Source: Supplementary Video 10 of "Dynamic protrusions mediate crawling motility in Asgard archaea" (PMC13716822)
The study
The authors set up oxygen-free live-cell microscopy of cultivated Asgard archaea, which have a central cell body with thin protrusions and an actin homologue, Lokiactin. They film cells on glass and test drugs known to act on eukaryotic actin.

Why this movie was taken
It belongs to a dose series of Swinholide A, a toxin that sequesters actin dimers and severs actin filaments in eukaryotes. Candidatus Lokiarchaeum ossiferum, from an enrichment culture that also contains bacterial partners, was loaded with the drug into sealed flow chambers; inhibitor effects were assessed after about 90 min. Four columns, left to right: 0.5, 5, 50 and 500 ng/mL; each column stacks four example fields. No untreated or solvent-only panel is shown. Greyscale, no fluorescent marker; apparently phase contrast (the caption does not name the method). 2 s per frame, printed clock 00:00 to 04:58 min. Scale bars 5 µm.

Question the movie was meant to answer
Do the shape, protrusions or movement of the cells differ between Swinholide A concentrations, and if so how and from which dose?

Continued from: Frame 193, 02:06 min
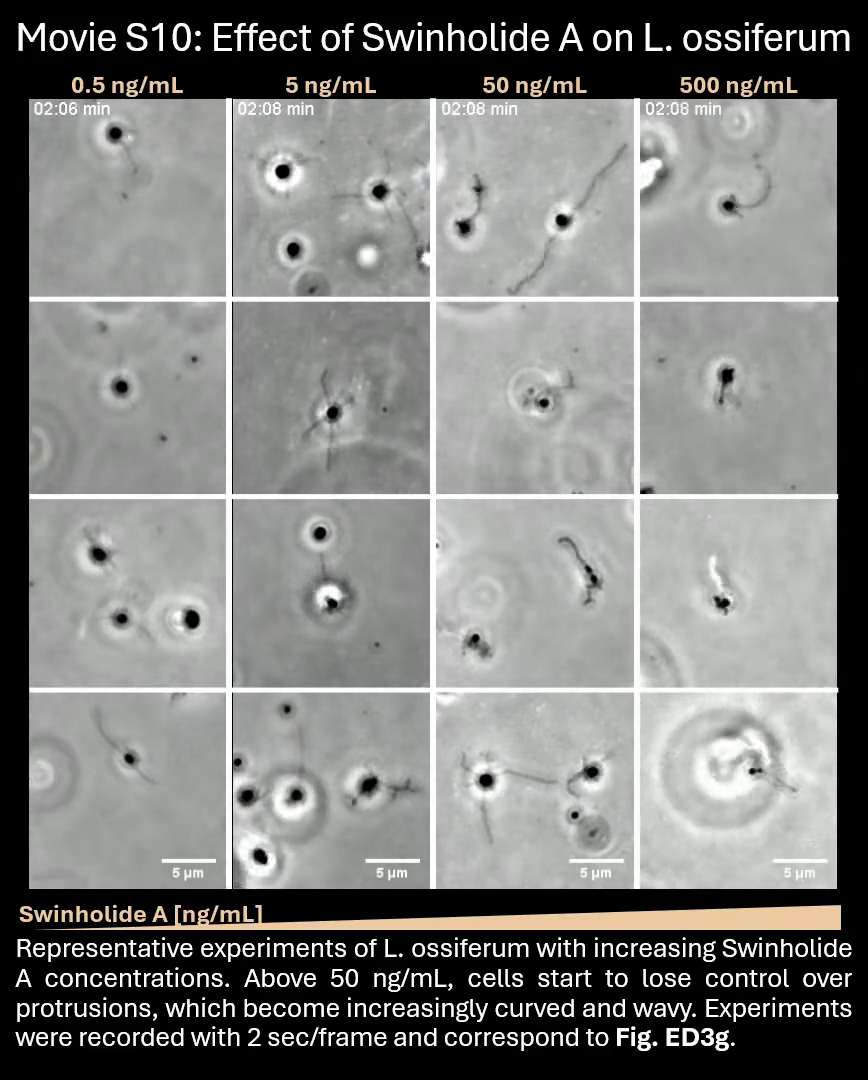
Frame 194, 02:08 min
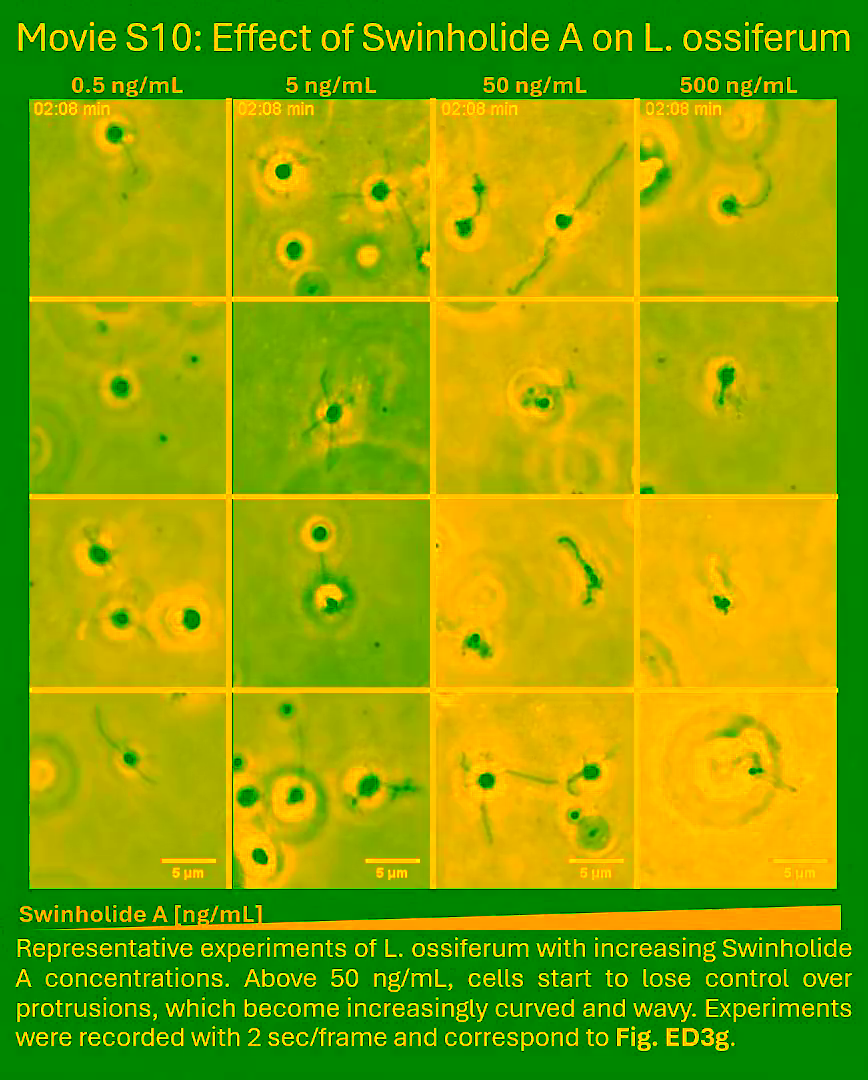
The cells show no new state at any dose here. The sudden change in tone also covers the title and caption, so it is a video fault, not a response of the cells or a reporter signal, and the cell images under it repeat the previous frame. The fainter third-field arm at 500 ng/mL is therefore not evidence that the protrusion retracted.

The unchanged shapes cannot be read as stillness: the bowed arm at 0.5 ng/mL, the C-shaped arm at 500 ng/mL and the anchored, wavy arms at 50 ng/mL look the same because no new moment was recorded. This is no test of whether any protrusion holds its shape, and the case for slack protrusions and weakened Lokiactin support is neither strengthened nor weakened.

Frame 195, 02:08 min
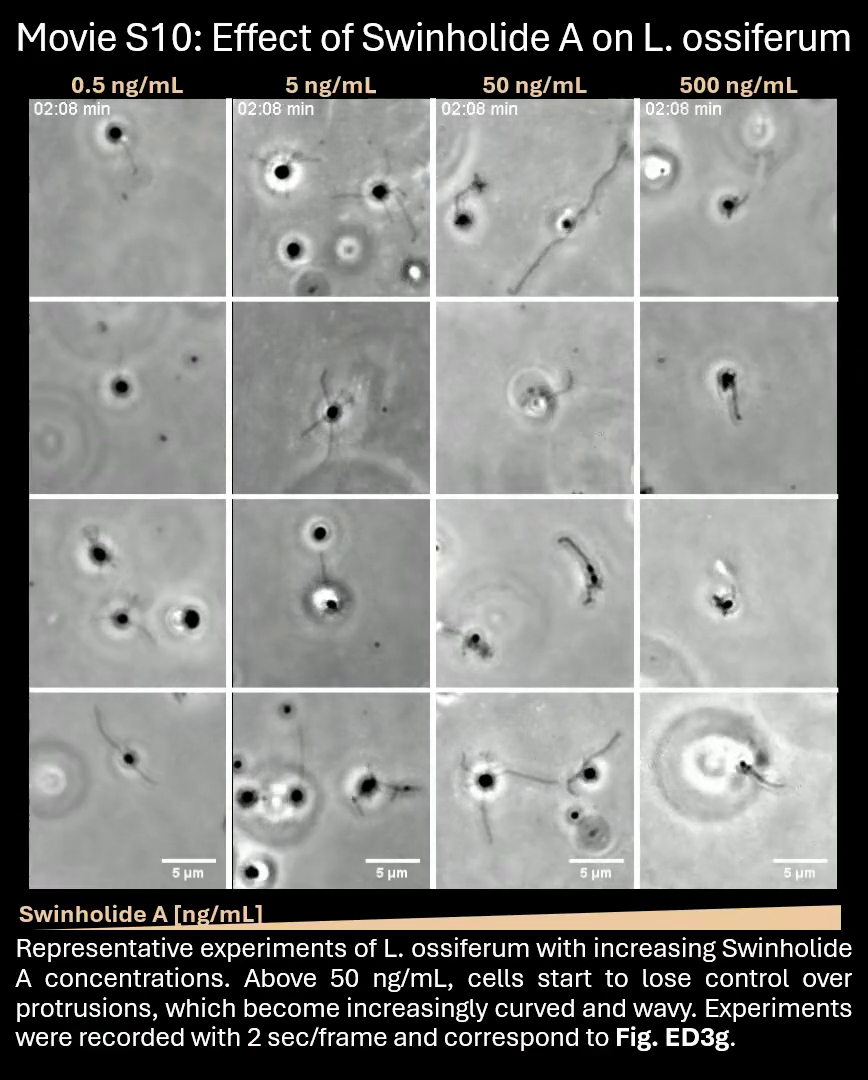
At 50 ng/mL, cells again let slack protrusions flex between fixed points. Within one 2 s step the long-armed cell's lower arm goes from wavy to nearly straight while both arm tips stay put and its body shifts slightly and defocuses. Such reversible waviness fits a flexible arm that thermal or fluid forces pull taut, probably one with weakened Lokiactin support. In the bottom field, the right-hand cell shows a second, almost straight arm about 4–5 µm long on the side opposite its hook. The hook is still there, so this arm has swung or tilted back into focus rather than formed by the hook unbending. The third-field hook also persists.

At 500 ng/mL, the top-field cell loses its visible C, leaving a short stub and a faint, defocused trace, so the arm has probably lifted rather than retracted. The second-field cell's arms now trail close together below the body.

The bottom 0.5 ng/mL and radiating 5 ng/mL cells keep their layouts.

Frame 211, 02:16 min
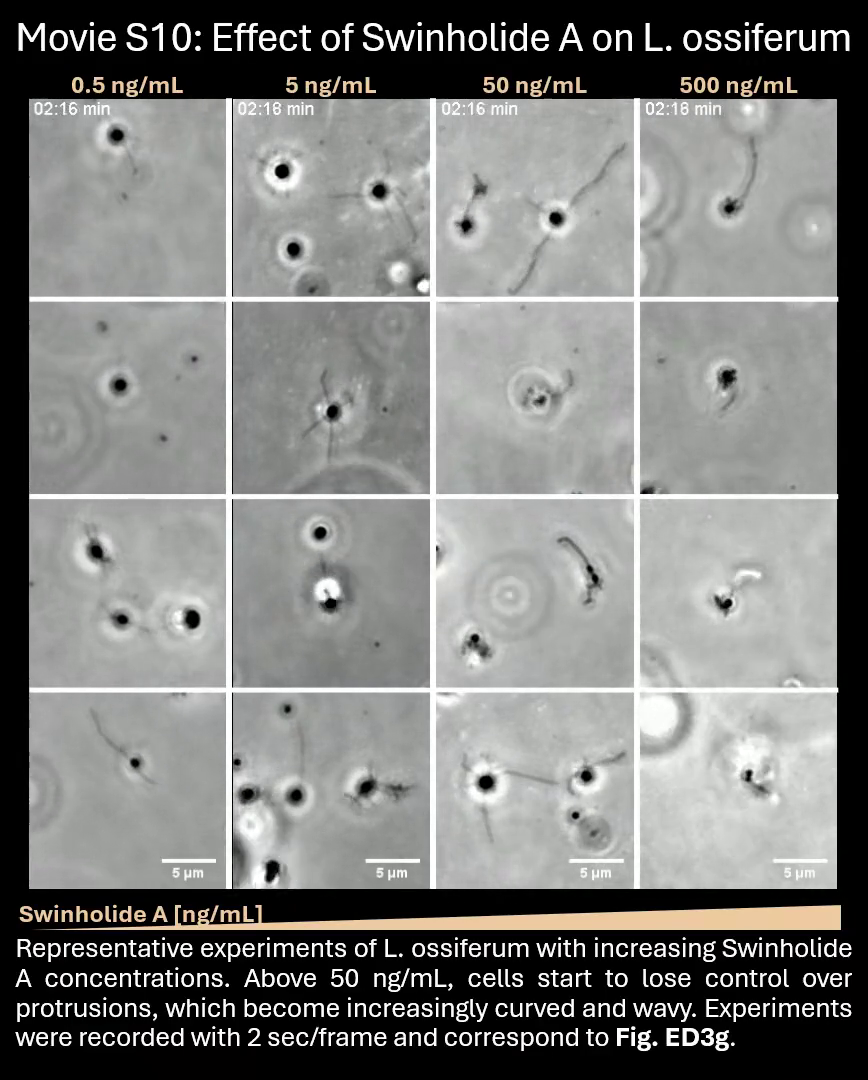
At 500 ng/mL, the top-field cell had lifted its arm rather than retracted it: the stub first shows as a small hook, then within about 2 s as a curved arm roughly 6 µm long, so quickly that a return to focus explains it better than growth. The third-field arm goes from upright to sharply bent partway along, its outer part out of focus, and the bottom-field arm goes from nearly straight to a J within a few seconds. Slack protrusions pushed by thermal or fluid forces fit all three, though tilt adds to the apparent bends.

At 50 ng/mL, the long-armed cell's body moves about 1 µm and again shows a short third protrusion. A suspended body passes over the upper arm's tip, yet the tip reappears in place, supporting firm anchorage. The bottom-field cell's extended arm kinks upward near its end, then partly flattens, while its hook stays beside the body; the third-field hook persists too.

The radiating 5 ng/mL cell and the bottom 0.5 ng/mL cell keep their layouts, though the 0.5 ng/mL arm is still bowed. Low-dose arms thus bend somewhat too, so weaker Lokiactin support at higher doses would be a difference of degree.

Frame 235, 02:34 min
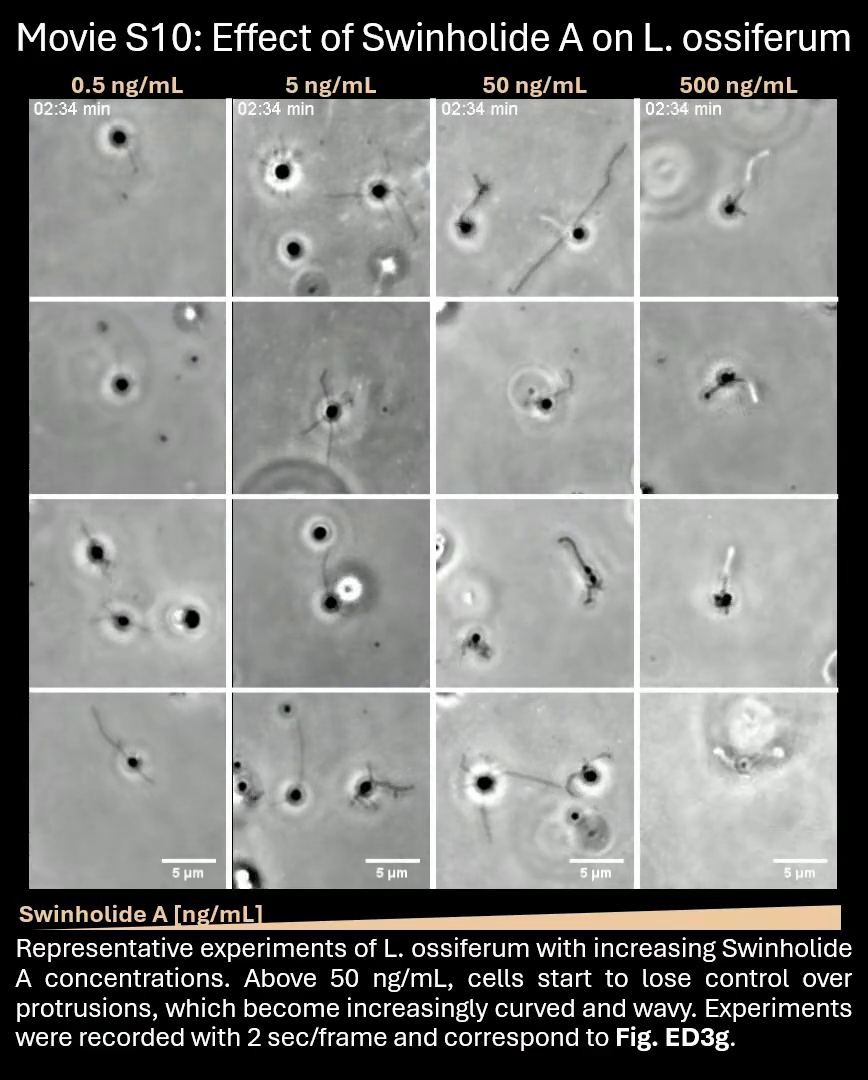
At 50 ng/mL, the long-armed cell's body moves about 2.5 µm sideways while both arm tips stay put. The arms lose their waviness and form one nearly straight line passing beside the body. This suggests that they join near the cell or continue as one strand with the body hanging from it, so my picture of a body strung between two separate arms may be too simple. Thermal or fluid forces could drive this. The bottom-field cell's extended arm becomes wavy, then folds or lifts out of view, leaving the hook that was already there on the other side of the body; the hook tightens slightly.

At 500 ng/mL, the top-field arm leaves focus and returns wavy, the third-field arm straightens and then lifts in and out of focus, and the second-field cell's trailing arms spread widely. These reversals again argue against lasting retraction.

Low-dose cells largely keep their layouts, although the branched 5 ng/mL arm draws its branches together. This still fits a graded loss of Lokiactin support, with attachment an unresolved contributor.

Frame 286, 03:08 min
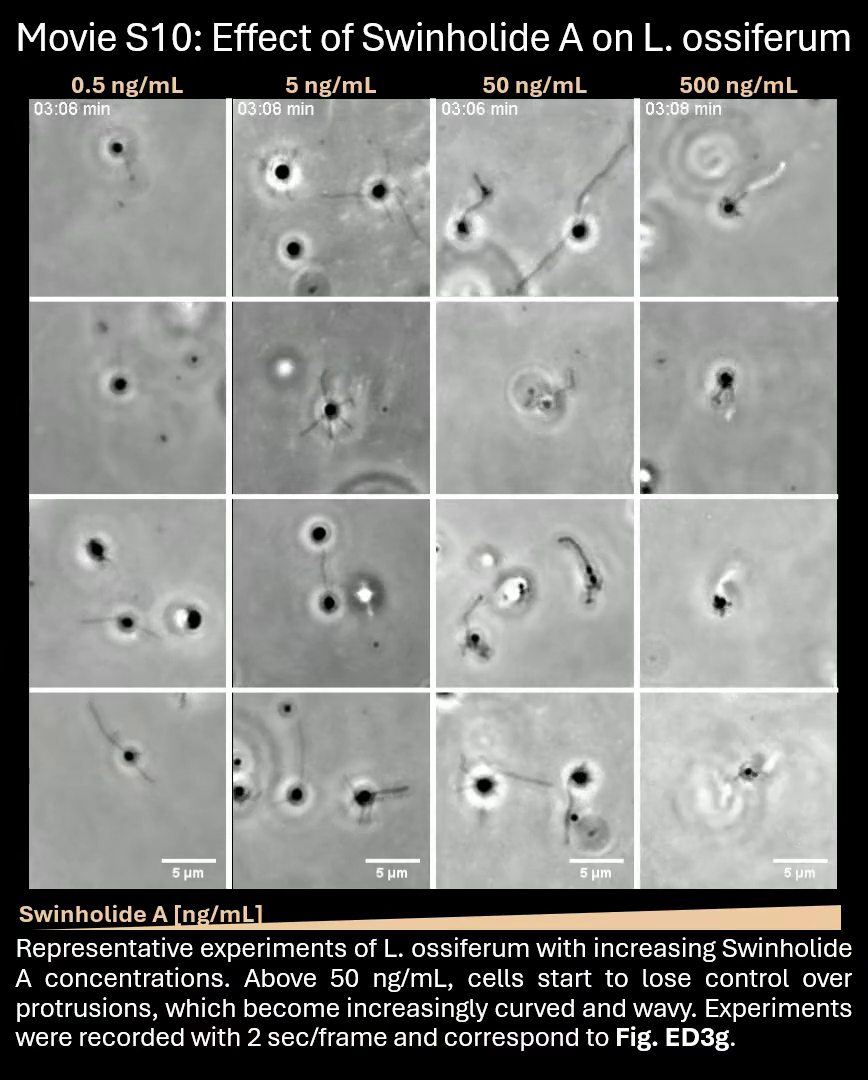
At 0.5 and 5 ng/mL, cells remodel straight protrusions while 500 ng/mL cells only bend theirs. In the third 0.5 ng/mL field, the lower cell lengthens an arm steadily, at about 0.025 µm/s, to roughly 4.7 µm. In the bottom field, a short side branch appears near the body and its base moves outward along the bowed arm. At 5 ng/mL, the radiating cell shortens its downward arm from about 5.5 to 3 µm in about 20 s and fans out shorter arms nearby, and the branched arm becomes a straight, tight pair. Steady growth, branching and withdrawal suggest working Lokiactin, though it was not imaged.

At 50 ng/mL, the long-armed cell's body first shifts along the line between its arms, showing its hooked third protrusion, then settles with both arms meeting at it and the upper arm bent close by. This weakens my idea that the body merely hangs from one continuous strand. The second-field body repeatedly bobs out of focus while its arm stays put. In the bottom field, the hook gives way to a mostly straight downward arm about 5–6 µm long, while the left-hand cell's downward arm loses most of its length.

At 500 ng/mL, the second-field arms swing together, spread, then trail as a hook within seconds. The third-field arm lies nearly straight for several seconds before lifting and curving, so these arms bend only intermittently, as passive, slack protrusions would.

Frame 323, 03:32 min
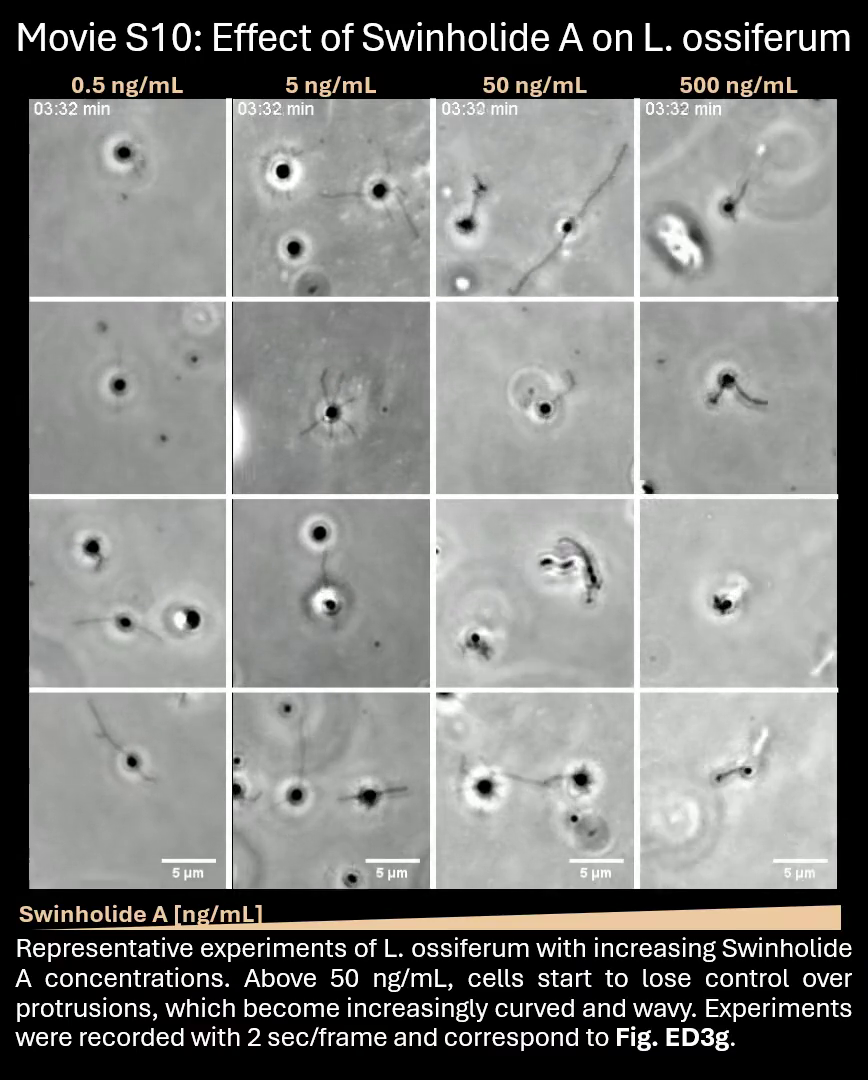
At 500 ng/mL, the cells keep swinging protrusions that neither hold a direction nor shorten for good. The second-field cell's clustered arms separate, curl and trail again before spreading apart, one ending as a shallow curve about 4 µm long. The third-field arm stands nearly straight, then bends and leaves view within about 15 s, more likely by lifting or folding than by retracting. Slack arms pushed by thermal or fluid forces still explain this, although tilt contributes.

At 50 ng/mL, the long-armed cell's body shifts about 1 µm and its arms straighten into one line again, consistent with slack drawn taut between anchors. In the third field, a wavy suspended object, perhaps a bacterial partner, drifts onto the hooked arm without visibly dislodging it, supporting firm attachment. The bottom-field downward arm disappears, and a kinked strand seems to link the two cells; overlapping arms could produce this, so it does not show a true bridge.

Low-dose cells keep building. At 5 ng/mL, the branched cell shows another straight arm opposite its pair, and the radiating cell raises a second arm beside its upper one. At 0.5 ng/mL, the third-field cell lengthens its arm past 5 µm, and the bottom cell's side branch now sits farther out, giving the arm a kinked look without softening it.

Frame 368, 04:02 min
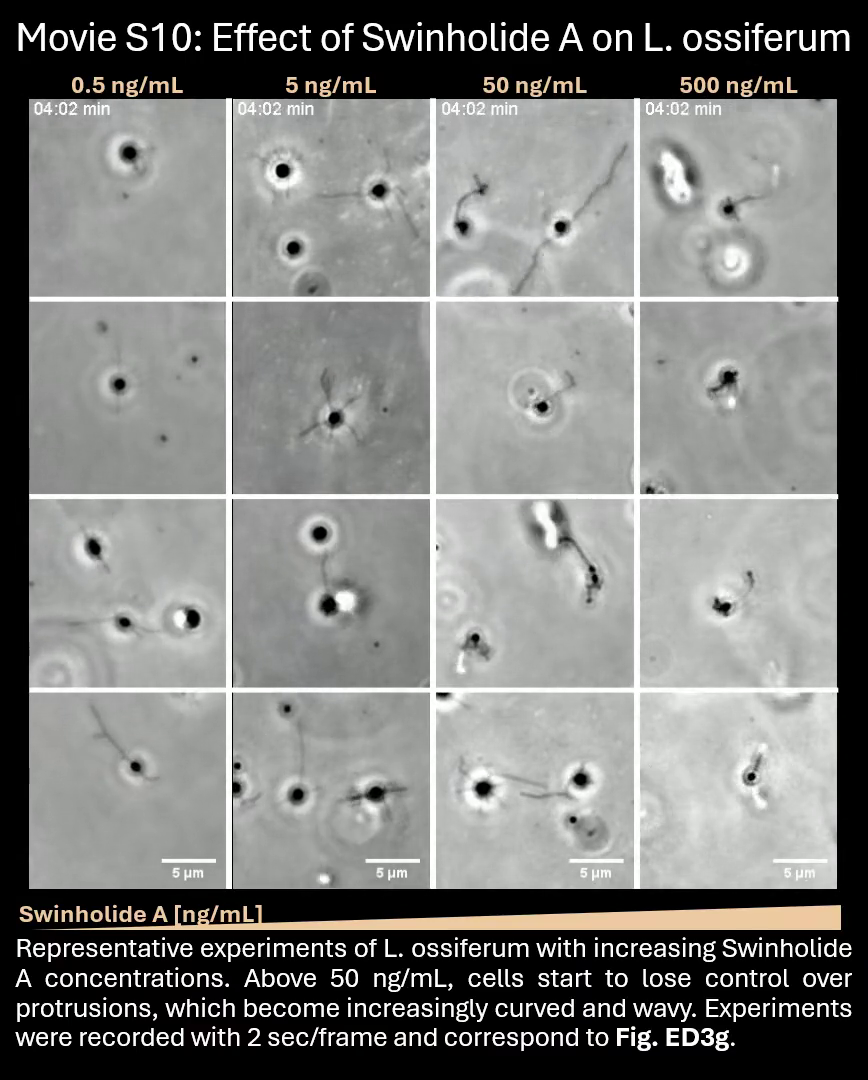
At 50 ng/mL, a cell that had kept its hook for minutes now lets it open, so its protrusion is flexible too. In the third field, the hook straightens and partly re-forms, then its outer part follows the wavy object as that swings upward and out of focus. The object, perhaps a bacterial partner, has stayed with the arm for about 30 s and probably tugs on it. This corrects my reading of firm attachment: only the inner part is held. In the bottom field, the apparent link resolves into two arms, one from each cell, passing without joining, so it was overlap rather than a bridge.

At 500 ng/mL, the second-field cell's spread arms fold together and gather below the body within about 20 s, partly lifting from focus. The third-field arm reappears curved, lies nearly straight, then bends upward, again arguing against retraction.

At 5 ng/mL, the radiating cell shifts about 0.6 µm, draws its two upper arms together from the base outward and lengthens a lower arm to more than 3 µm. At 0.5 ng/mL, the third-field arm and the bottom cell's side branch both persist, still nearly straight. Low-dose arms bend less and change mainly by growth and branching, consistent with graded loss of Lokiactin support, still inferred.

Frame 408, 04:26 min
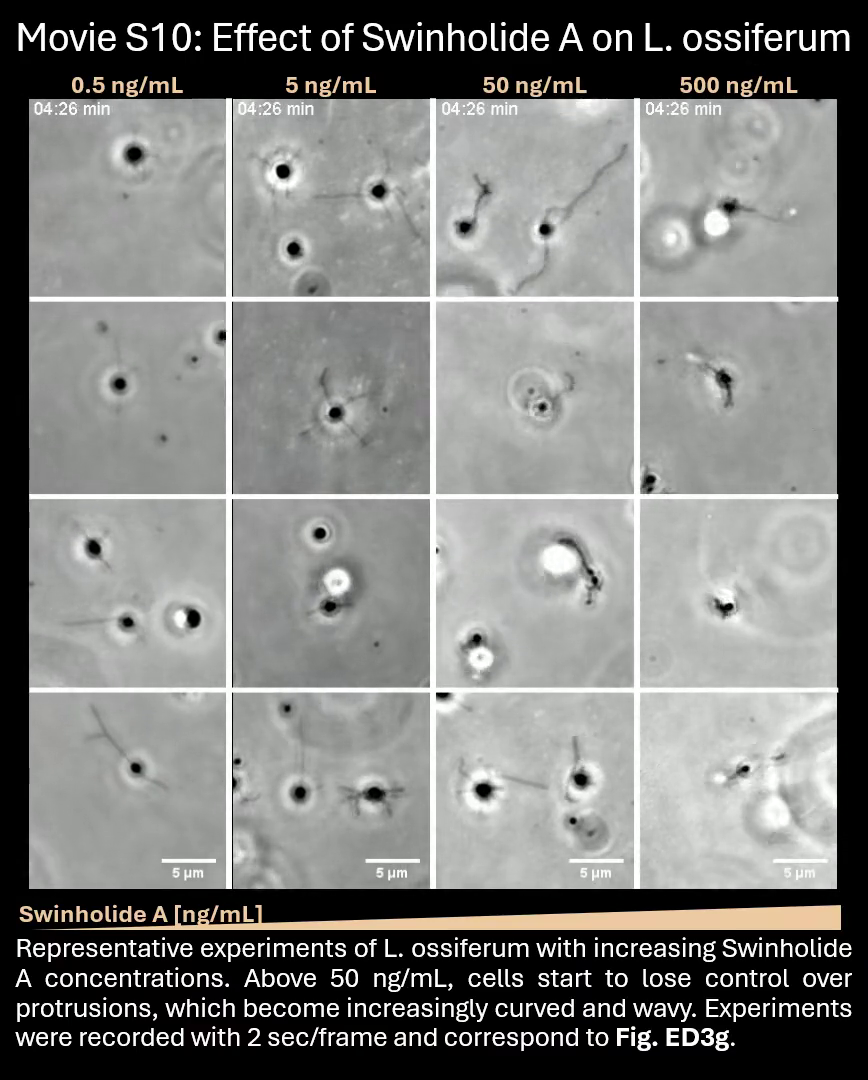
At 50 ng/mL, the cell with the partly freed hook has a slack arm that follows whatever pulls on it. In the third field, the arm arches back over within about 4 s as the suspended object, perhaps a bacterial partner, moves, and its outer part follows the object while the inner end stays put. The association has now lasted nearly a minute, supporting a real tether. The long-armed cell's body shifts about 1.5 µm and its taut arms turn wavy again with their tips in place. In the bottom field, one cell's sideways arm gives way within about 4 s to an upright one that stays fairly straight, so 50 ng/mL does not make every arm wavy.

At 500 ng/mL, the second-field cell's gathered arms spread apart again, while the third-field arm straightens, lifts and leaves view.

At 5 ng/mL, the third-field cell loses the straight arm that had reached its neighbour for about three minutes, within roughly 8 s, probably by retraction or release. The radiating cell's lower arm continues to lengthen, to just over 4 µm, and the branched cell splays short, mostly straight arms. The bottom 0.5 ng/mL cell's shorter arm straightens. Bending still separates doses better than movement, consistent with weakened Lokiactin support.

